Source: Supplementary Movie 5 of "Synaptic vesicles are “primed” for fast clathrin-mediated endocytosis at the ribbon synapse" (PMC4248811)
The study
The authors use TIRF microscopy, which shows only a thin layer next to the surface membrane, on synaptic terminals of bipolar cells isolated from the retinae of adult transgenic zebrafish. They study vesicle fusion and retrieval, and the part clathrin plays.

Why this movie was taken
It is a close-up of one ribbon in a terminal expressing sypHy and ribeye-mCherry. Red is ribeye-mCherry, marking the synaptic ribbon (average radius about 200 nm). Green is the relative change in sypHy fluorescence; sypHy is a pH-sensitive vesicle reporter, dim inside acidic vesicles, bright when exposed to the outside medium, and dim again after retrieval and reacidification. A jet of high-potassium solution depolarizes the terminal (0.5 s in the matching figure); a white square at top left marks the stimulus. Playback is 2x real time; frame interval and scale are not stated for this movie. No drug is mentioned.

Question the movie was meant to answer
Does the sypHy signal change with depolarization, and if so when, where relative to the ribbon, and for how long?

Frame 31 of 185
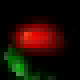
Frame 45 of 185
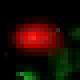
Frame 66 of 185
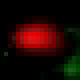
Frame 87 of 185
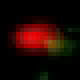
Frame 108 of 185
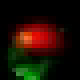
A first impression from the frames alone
Long quiet period after the evoked response, followed by return of local sypHy activity. Seen: before the jet, the ribbon brightens (frames 4-5) and the membrane beside it has a strong patch (frames 2-10). After the evoked rise has cleared, that flank is almost black in every sampled frame from 47 to 98. The ribbon is nearly free of sypHy to frame 80, with only weak flicker at 84-94. Signal is weak at frame 103, then strong at frame 108 and in several later episodes (112, 135, 154, 159). Noise at constant gain should not pause for this long and then resume at the same place. Established: ribbon synapses need seconds to refill the releasable pool after strong release. Inference: if the fluctuations include spontaneous fusion, the silence could be a refractory period from vesicle depletion or reduced calcium entry, and the return could be refilling. If the marker is the 0.5 s jet, the silence lasts about 10-12 s. Rivals: the jet left this edge lifted from the glass for a while, retrieval took the surface reporter below its resting level, or the analysis clips negative changes to black. No note treats the flank silence and its later end as one phase.

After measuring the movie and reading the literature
Dark pause at one ribbon, unshared by others
After the stimulus, the cell edge beside one synaptic ribbon shows no above-baseline reporter signal for about 12 seconds and then flickers again, but the other four ribbons in the cell do not share this pause, similar gaps occur in 18 of 131 patches with no detectable common timing, and the display turns every below-baseline value black, so a recovery pause is not supported.

What could not be tested comes first: cause. There is one jet, the data are clipped, and there is no mock jet or membrane label.

The question is whether a ribbon synapse, after one strong burst of release, falls silent for some ten seconds before its background activity resumes.

The dark interval exists. The membrane beyond the lower-left of the ribbon stays near zero for 58 frames (45-102), then flares at 108-112 and later. At an inferred 0.2 s per frame it lasts about 12 s. The ribbon is less quiet: fully dark only near frames 60-76, flickering from 81. Meanwhile a patch at the lower right of the same crop is at its brightest (mean 59 against 12 later), so nothing global dimmed.

Black is set at dF/F = 0. A site whose signal sinks to or below its resting level will look wholly silent, then appear to wake. The total blackness is therefore a product of display; the low stretch beneath it is real.

It is not plain noise. A clipped, correlated noise model fitted to this flank outside its silence gives such a gap in at most 0.3% of runs; fitted with the silence, in 16% or more. Each fit is biased in its own direction, so some slow change at this site is likely.

That change is not shown to be a synaptic pause. In the whole-cell movie 18 of 131 separate patches have a gap of at least 55 frames, and all 18 end. Gap starts do not cluster after the response (31% against 39% in shuffled timing, P = 0.81). Of five ribbons given the same jet, only this one is darker in frames 45-102 than later; the other four are less dark. In a second sypHy cell, dark runs before the stimulus are as long as those after it. The flank also flickered more before the jet than during the response, so its flicker is no proven measure of fusion.

Against this reading, ribbon and flank quieten together, and the whole footprint dips modestly at frames 80-120 (0.158 against 0.204 later). A jet-caused local lift of this narrow tip or a lowered resting signal remains possible; the red image is fixed and cannot show movement.

The source paper shows this ribbon at 20 s with flank signal back, without comment. Its average of 615 sites decays smoothly without undershoot. Searches found no such silence.

Conclusion: a real low stretch at one site, exaggerated by a clipped display, shared by none of the other four ribbons. Refilling is unsupported but not excluded at this site.

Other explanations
1. Refractory period from vesicle depletion, then refilling (about 5%). For: it follows strong release, the silence exceeds stationary noise at this site, pool recovery over seconds is established. Against: 0 of 4 other ribbons share the window; neighbouring patches bright throughout; flank active again during frames 15-33; pre-jet flank signal (159) exceeds that during the response (101). Nothing shows the flickers are fusion.
2. Jet- or retrieval-caused local lowering of the resting signal, or lift of this tip from the glass (about 20%). For: ribbon and flank co-vary; modest footprint dip at 80-120; narrow tip, edge-hugging episodes. Against: the lower-right patch peaks then; opposite rims not anticorrelated late (about -0.1); no undershoot in the paper's averages (Figs 4, 5A); no clustering of gap starts after the response. It differs from the best explanation only in being caused by the jet, and one jet cannot settle that.
3. Reduced calcium entry after the jet (about 2%): calcium was not imaged; expected at all ribbons and not seen in 4 of 5.
4. Pure stationary noise (about 2%): disfavoured at this site.
5. Global illumination, focus or duplicated frames (about 1%): excluded by bright neighbours and no exact duplicates.

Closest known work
Nearest: PMC4248811 (source, opened): same ribbon and recording; averaged sypHy decays to baseline with no pause or rebound. What is left as new is only the single-site pause, whose cause is untested.
PMC6598641 (opened, passages): sypHy at zebrafish bipolar ribbons under voltage clamp; same reporter and synapse; single evoked events, Gaussian noise around zero without stimulus; the passages read do not address suppression of unstimulated activity after release.
PMC2794884 (opened, passages): TIRF of goldfish bipolar terminals; waits at least 40 s between trials for recovery and warns that imaging depends critically on how the cell sits; the passages read report no silence.
PMC4786419 (opened, passages): vesicle loss and replenishment on ribbons after brief depolarization; same refilling idea, tracked vesicles rather than footprint sypHy.
PMC9223732 and PMC7808332: seen in search only, not opened. Searches in checks found no report of a 10 s post-stimulus silence of sypHy flicker, but they cover only the openly licensed part of the literature.

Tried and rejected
My own first reading, plain chance noise, was tested again and weakened: with the silence left out of the fit, P is at most 0.003. Frame duplication and global dimming: rejected. Drift from the red channel: impossible, red is static. Lateral rocking by rim sectors: no late anticorrelation. Common timing across five ribbons: not found. Clustering of gaps after the response: not found, P = 0.81. Movie 3 run lengths: no lengthening after stimulus. Clathrin Movie 2 as control: not used; my marker test failed there and the response is long. Positive control: the active fraction detects the evoked response (0.25 to 0.42 in Movie 4; about 0.15 to 0.50 in Movie 3). No positive control exists for the timing test at a known refractory pause. Figure-to-frame matching was by eye only.

